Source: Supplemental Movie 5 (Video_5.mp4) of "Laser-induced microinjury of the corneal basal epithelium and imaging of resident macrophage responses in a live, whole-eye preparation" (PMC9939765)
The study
The authors inject a lipophilic membrane dye into the anterior chamber of enucleated mouse eyes, scan a small area of the corneal basal epithelium at high confocal laser power to damage it, and film resident stromal macrophages in the intact eye, ex vivo at room temperature.

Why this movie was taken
It is the live recording of a Cx3cr1 +/GFP cornea that was afterwards fixed and immunolabelled for MHC class II, so that filmed cells could be typed. One panel, greyscale: bright cells are Cx3cr1:GFP+ resident corneal stromal macrophages; the dye is not evident as a separate colour. The dashed cyan box marks the region of microdamage. The symbols ϕ and * mark two macrophages identified again after immunolabelling. The movie opens with a text card. Z-stacks were taken 1.0-1.5 µm apart. The printed clock reads 01:44:46 at the end, apparently h:min:s; the frame interval and the clock time of the damage are not stated. Scale bar 30 µm.

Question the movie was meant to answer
Do macrophages near the damaged region change shape or position over time, and do individual cells differ?

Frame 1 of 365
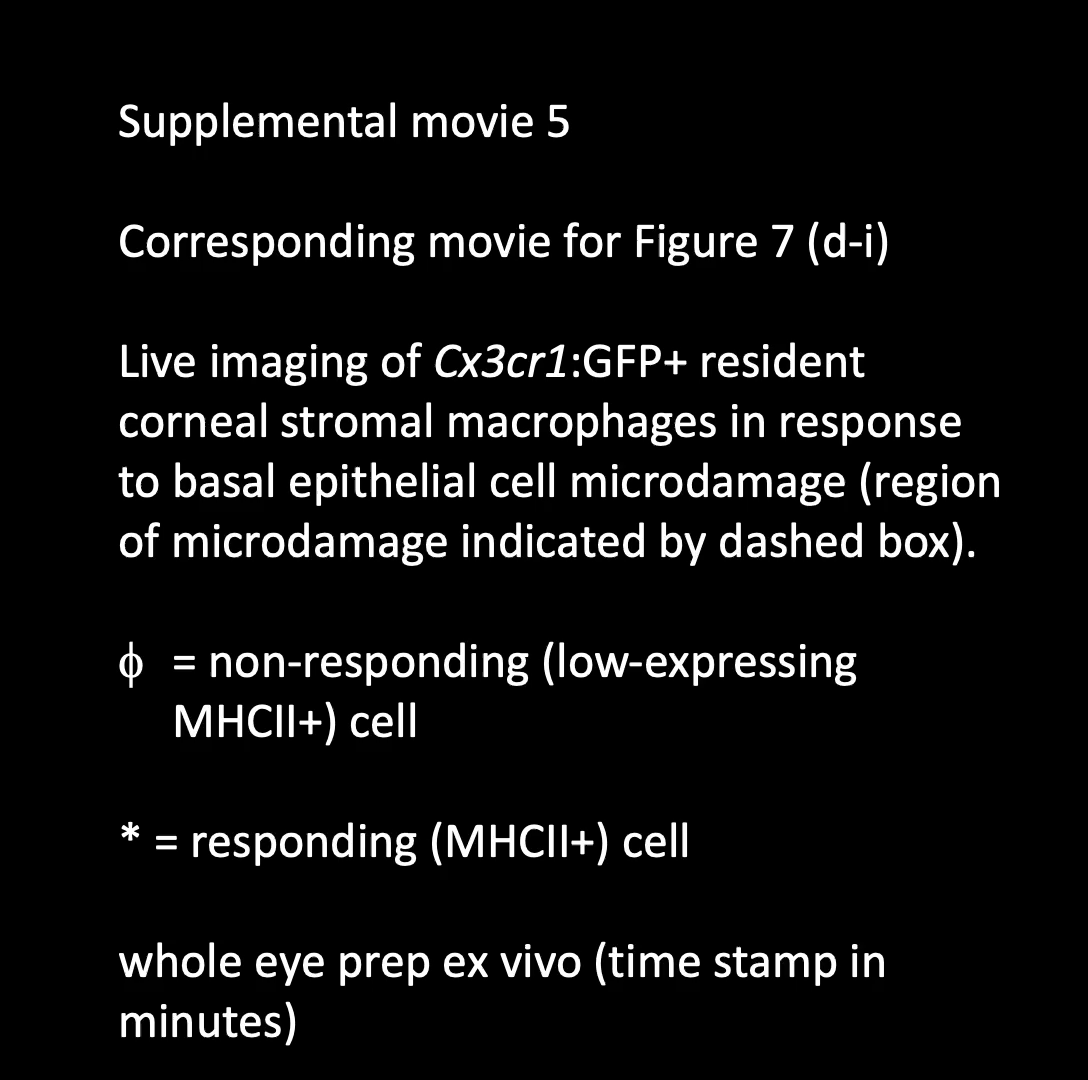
The mouse cornea holds a resident immune network beneath its epithelium: macrophages lie among the collagen lamellae and keratocytes of the avascular stroma, separated from the basal epithelial cells by the basement membrane. In the heterozygous Cx3cr1 reporter mouse, GFP marks these macrophages and should reveal their bodies and processes. In other tissues, resident macrophages survey their surroundings with such processes, and injured cells release signals such as ATP that can draw processes or whole cells toward damage.

The experiment injures a small patch of basal epithelium and asks whether stromal macrophages nearby sense it and change shape or position. Because the eye is enucleated, blood flow cannot deliver new leukocytes, so any response should come largely from cells already in the tissue; room temperature probably slows it.

No tissue is visible yet, so the macrophages' starting state is unknown. The opening card gives the authors' classification: one tracked cell (*) is a responder and MHC class II-positive, the other (ϕ) a non-responder with low MHC class II. That suggests antigen-presenting phenotype might go with responsiveness, but MHC class II was typed after filming, and two cells cannot establish the link. Distance or depth relative to the damage could also explain a difference.

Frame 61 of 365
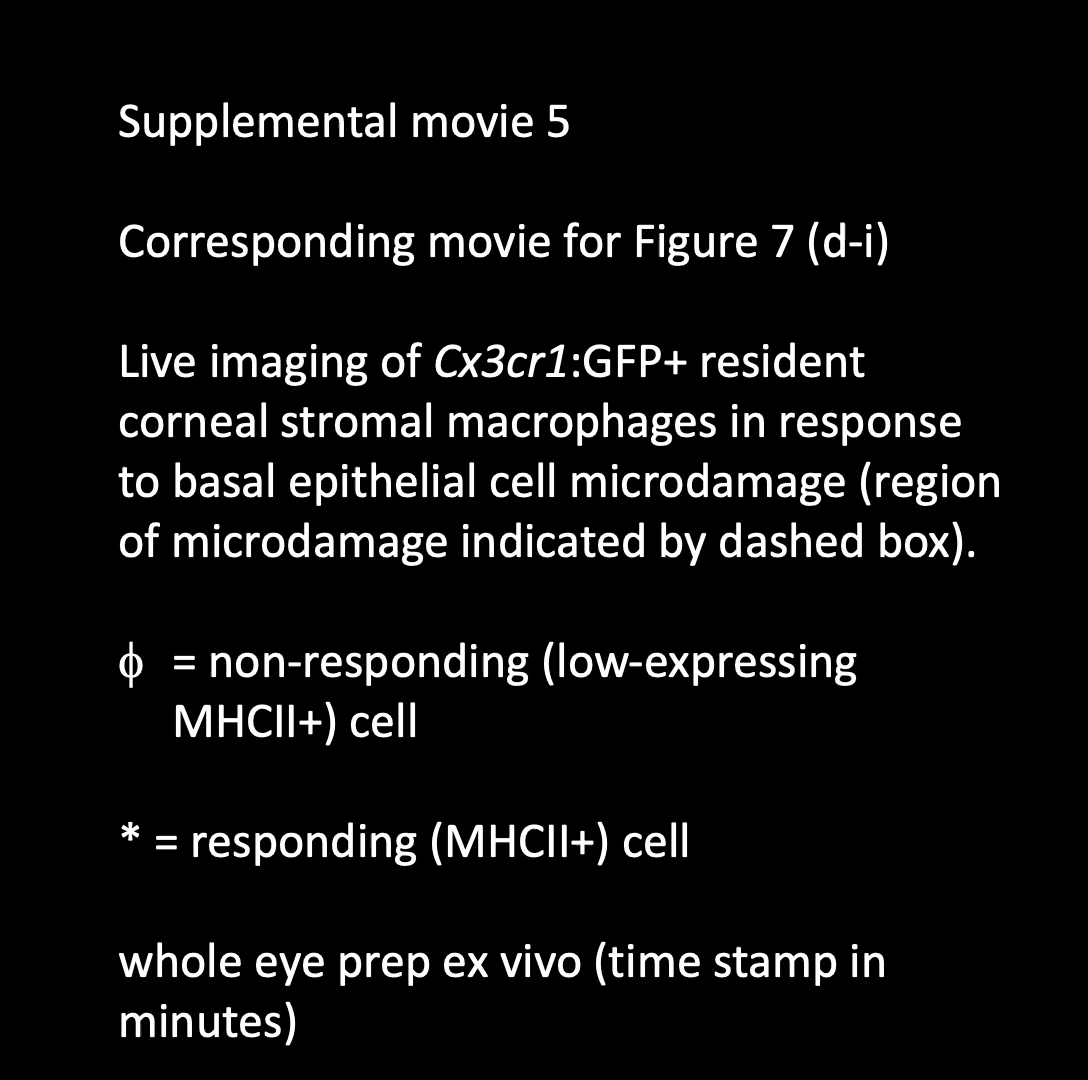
The macrophages remain unseen: the opening card is still up, so this interval contains no tissue and no biological time has passed. Nothing here shows whether the stromal cells were resting, surveying or already reacting.

One point on the card deserves care when the cells appear. It describes the non-responding cell (ϕ) as low-expressing MHC class II-positive, so the two tracked macrophages probably differ in how much MHC class II they carry rather than in having it or lacking it. In other tissues, resident macrophages vary along such a gradient and can raise MHC class II when activated, usually over many hours. A recording of under two hours at room temperature is therefore short for a large rise in new protein, so the later staining probably reflects mostly each cell's state before injury, though this movie cannot test that.

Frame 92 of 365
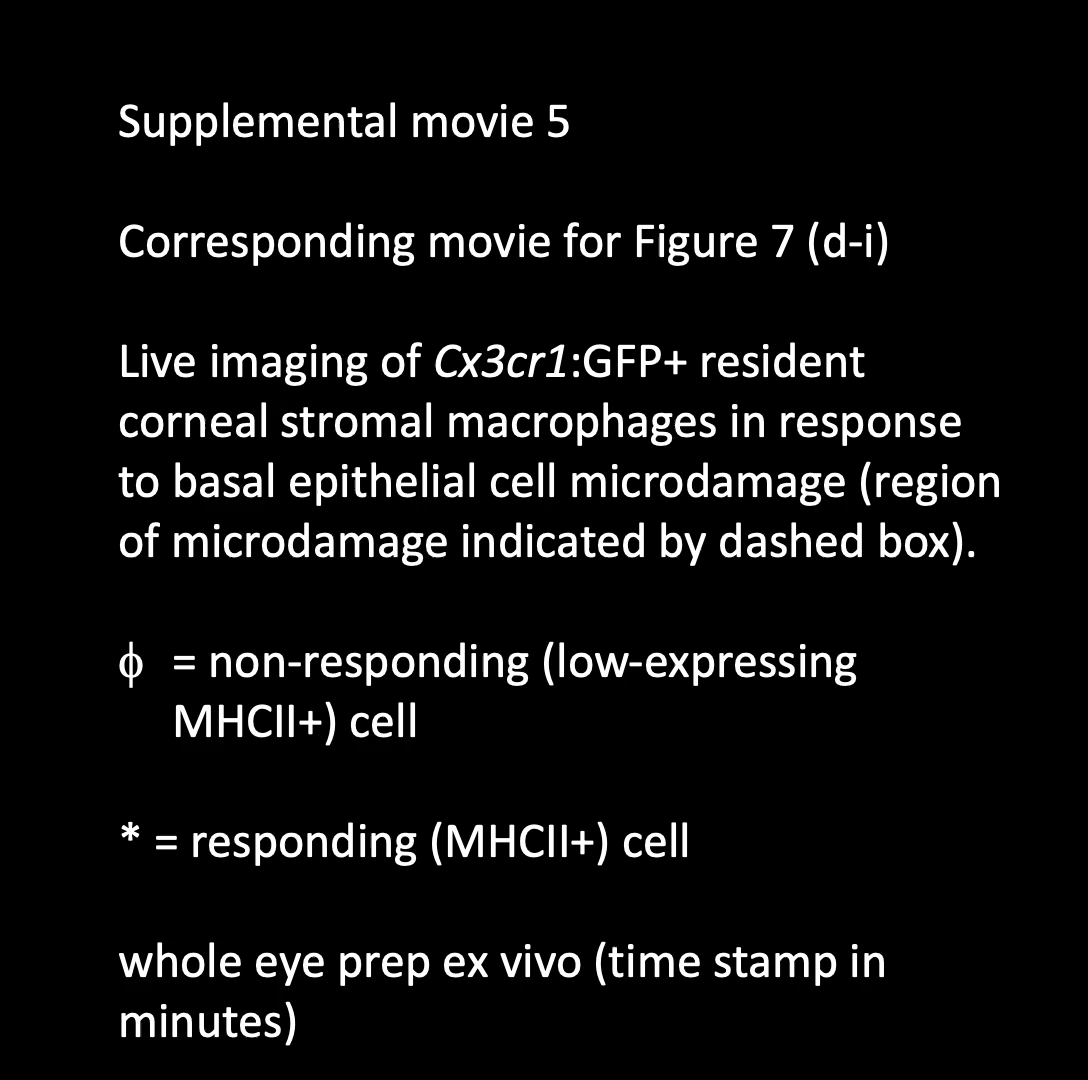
The corneal macrophages are still out of view behind the opening card, so the tissue has shown no behaviour yet, and neither tracked cell's baseline shape nor its distance from the injured epithelium can be judged.

When the cells appear, "responding" could mean two different things. A macrophage may keep its body anchored between the collagen lamellae and only extend or retract processes, which needs local actin remodelling, or it may move its whole body, which also requires it to squeeze through dense matrix. In other tissues, process extension toward damage can begin within minutes, while body movement is usually slower. Directed growth toward the damaged patch would suggest sensing of an injury signal; movement in all directions would fit ordinary surveillance equally well. The card does not say which behaviour earned the * cell its label.

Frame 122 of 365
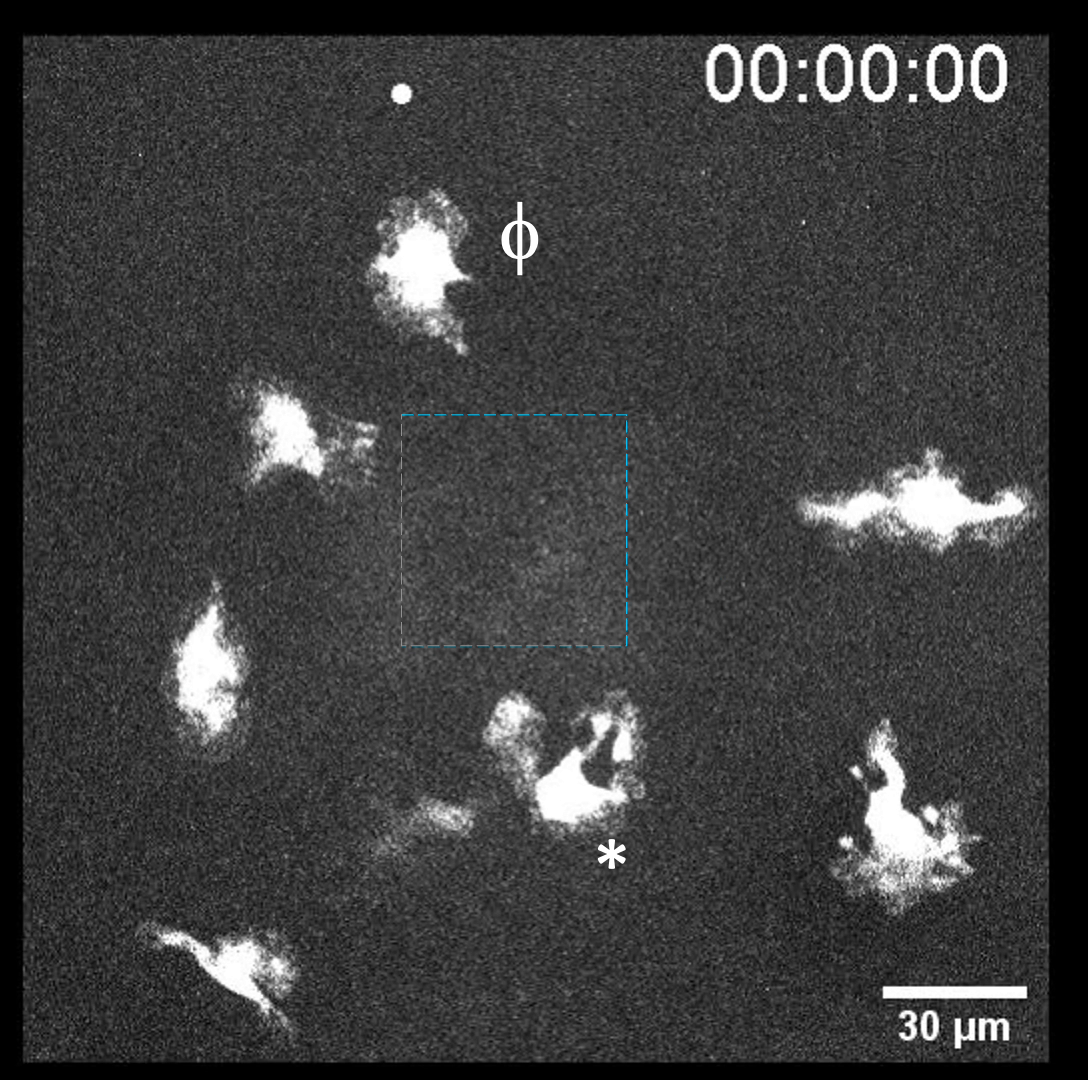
The resident macrophages come into view at clock zero as a sparse network. Seven bright GFP+ cells and one faint one, probably deeper or only partly in the imaged volume, lie tens of micrometres apart, and no distinct macrophage occupies the damaged patch. Their shapes already vary: some are compact, others stretched or branched, which probably reflects both surveillance and the room each cell finds between collagen lamellae.

The * cell starts with two arms reaching toward the damage, their tips about 10 µm from it, whereas ϕ is compact with a short fringe of processes. Both bodies sit roughly 30 µm from the box, so lateral distance alone, which I raised earlier, now looks a weak explanation for their different labels; depth remains open.

The damaged patch and the tissue just around it glow diffusely, almost 30% above distant stroma. In brain, laser injury leaves an autofluorescent core [PMC7769883], so the damage here was probably recent, although dye or out-of-focus light could add to the glow. This single time point still cannot show a response: the * cell's arms may predate injury or be an early reaction. An unlabelled neighbour beside the box also has faint processes pointing toward it.

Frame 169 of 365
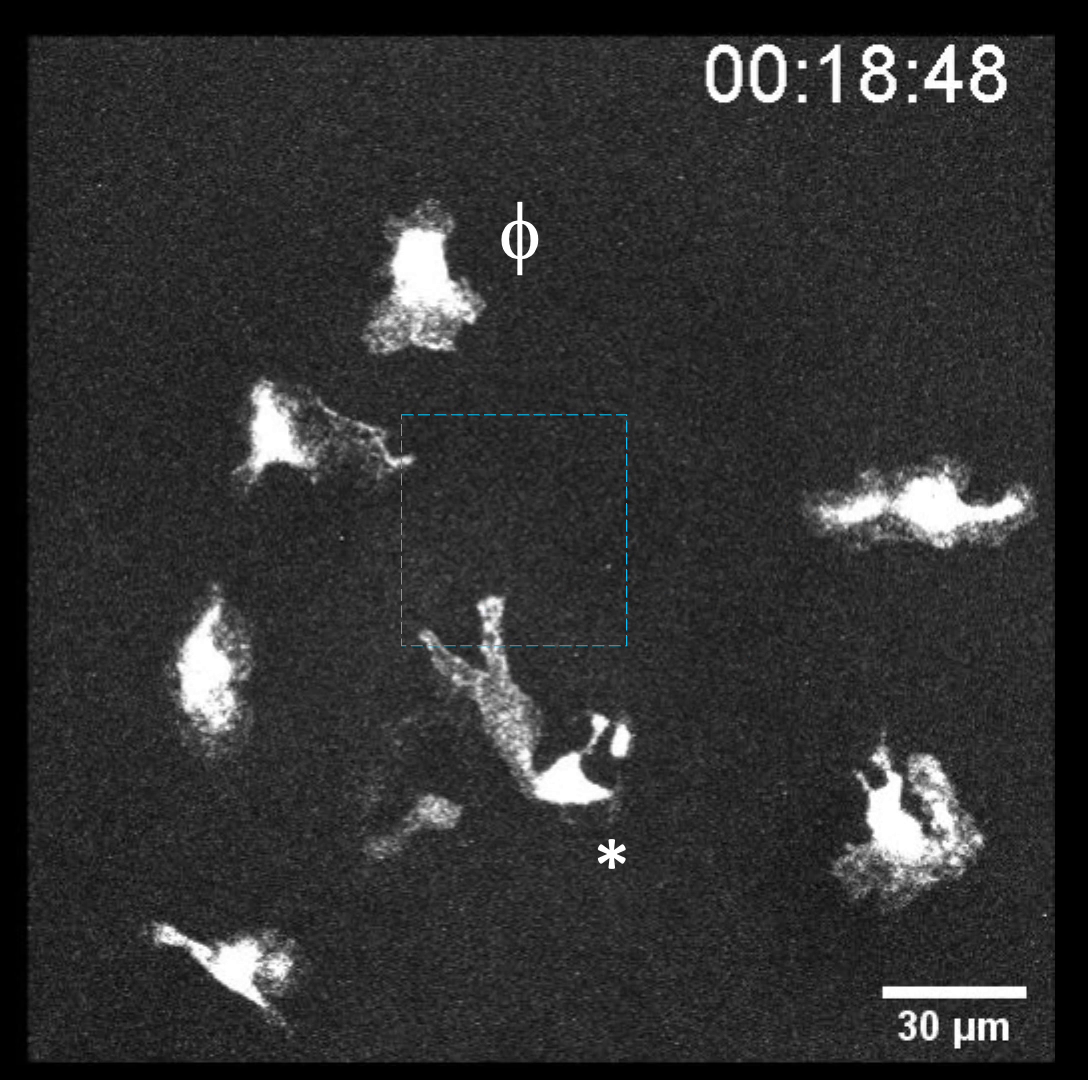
The * macrophage is now reaching into the damaged area with its body still anchored, so this is local process growth rather than migration. One of its two arms lengthens by about 20 µm in 19 minutes, roughly 1 µm/min. Its broad end splits by 8 minutes, and the leading branch then crosses into the box, ending about 10 µm inside. The other arm loses its faint outer part, so the cell becomes polarised. Actin assembly at the tips, guided by ATP or another damage signal, is a probable cause: in brain slices, microglial processes need actin remodelling and the P2Y12 receptor to move toward a laser injury [PMC7769883]. The fork may reflect two tips competing or finding separate paths between lamellae.

The unlabelled neighbour also extends a thin process, by about 8 µm, to the box edge, and a very faint arched process, apparently from the faint macrophage, grows to within about 10 µm of the box, passing close to *. So * is not the only candidate responder. ϕ redistributes its fringe toward the damaged side without advancing, and a more distant cell grows a side lobe not aimed at the damage, so motility alone is not a response.

The glow over the damaged patch fades over the first quarter hour, which fits a recent injury. Convergence favours attraction, but without a pre-injury baseline or depth, neither cause nor contact with epithelium is proven.

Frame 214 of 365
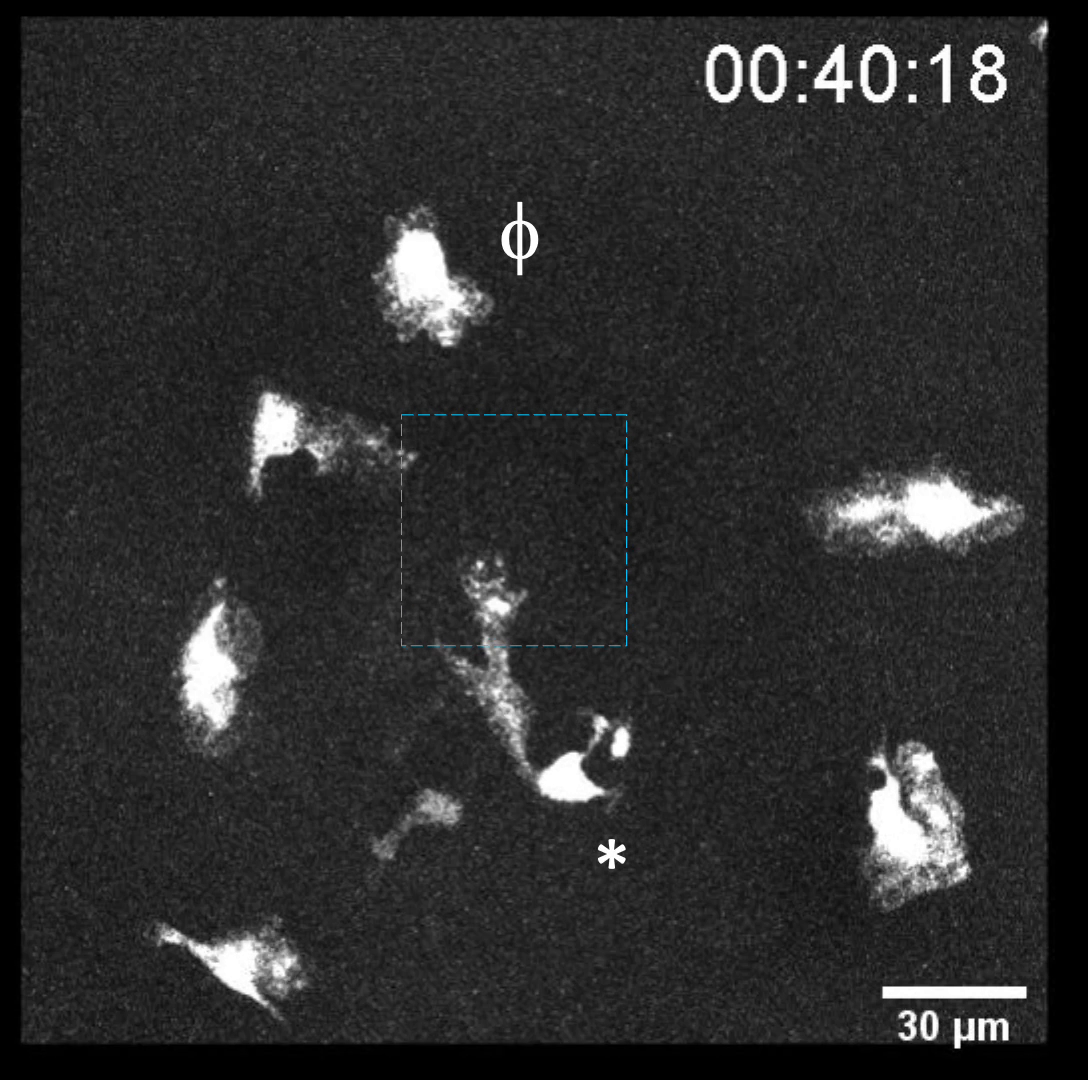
The * macrophage shifts from lengthening its leading branch to elaborating the tip inside the damaged area. The branch gains about 9 µm by 29 minutes, reaching nearly 20 µm into the box. Its thick front then draws back about 3 µm at 32 to 35 minutes and returns by 37 minutes, so the tip stays active around a held position while its end spreads into a lobed, spotted head. The sister branch thins and its outer part fades, supporting the idea of two competing tips, with actin and cytoplasm probably redirected to the winner. The body stays anchored. Arrival at the signal source, a weakening gradient or a physical barrier such as the basement membrane could each explain the stall. Its timing resembles microglia, whose processes converge on a laser injury in 20 to 30 minutes [PMC7769883]. The bright spots may be thick folds of GFP-filled cytoplasm; engulfed debris cannot be shown.

The neighbour's process still ends at the box edge but changes from a distinct strand to a diffuse, broken veil, so its reach is not sustained as growth. By 37 minutes the same cell also has a thin short process on the side away from the damage, so it is not purely polarised toward it. ϕ again reshapes its fringe without advancing, and the distant lobed cell draws in part of its fringe and wraps its side lobe closer. Motility is therefore widespread, whereas sustained entry is seen only in *.

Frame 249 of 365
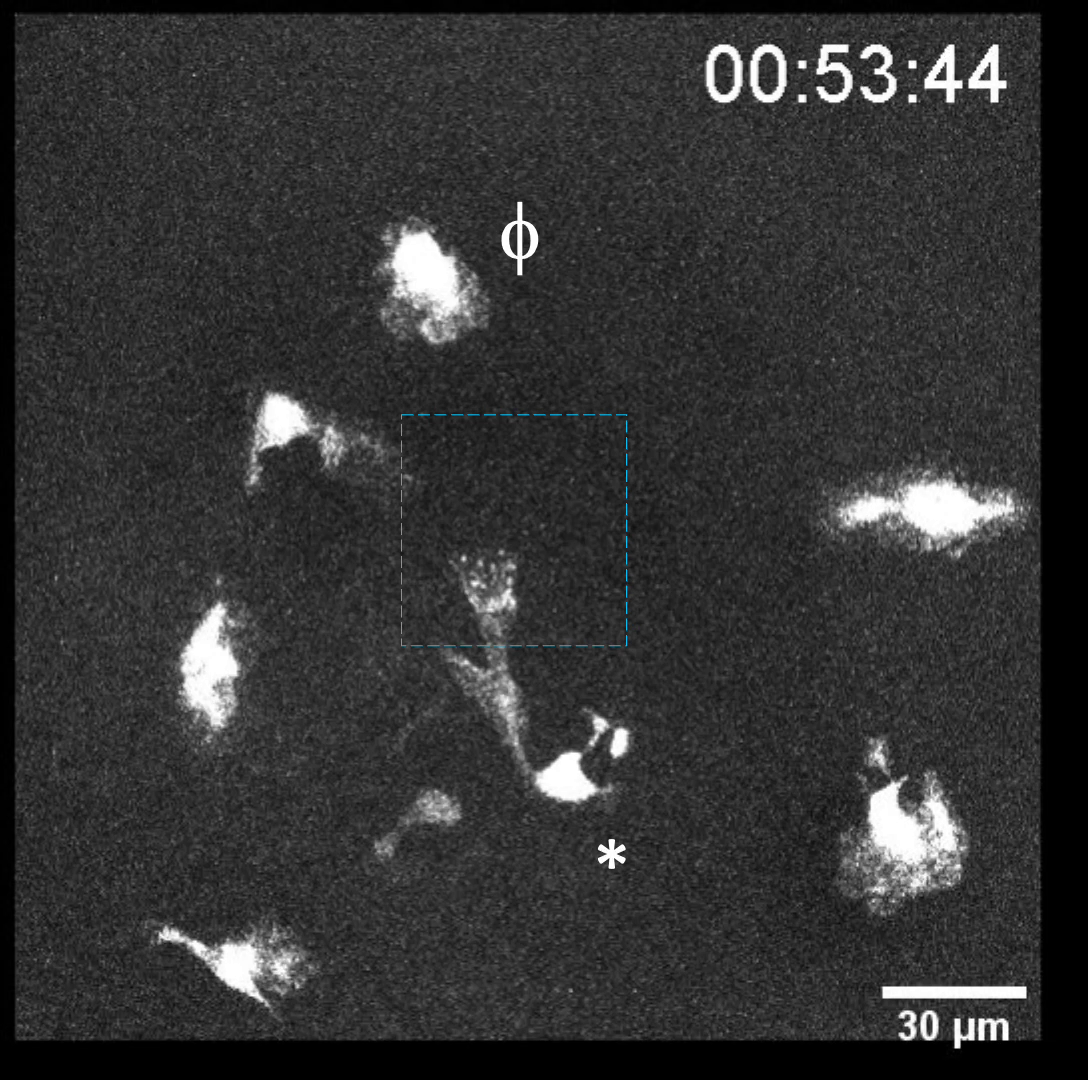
The * macrophage holds its reach inside the damaged area and keeps remodelling the tip there. Its front stays nearly 20 µm inside the box, the depth it first reached at about 29 minutes, while the lobed head opens into a fan of short fingers studded with bright spots. Actin probably still turns over at the tip without net advance, as expected from local probing or a barrier; the spots may be finger ends or folds, and uptake remains unproven. The sister branch persists at the box edge, so my claim that a winning tip was draining it now looks too strong.

The neighbour's outer process fades further while brighter material gathers near its body, suggesting partial withdrawal, or movement out of the imaged depth. Between this cell and *, just outside the corner of the box, faint looped outlines begin to show. They look like the rim of a very thin macrophage sheet, but no parent cell can be traced.

ϕ becomes more compact without advancing. The distant lobed cell remodels most: its side lobe first arches over the body, then shortens, while a knobbed process forms on a narrow neck and a veil spreads from its opposite end. This undirected activity shows that the stall in * is not tissue-wide loss of motility.

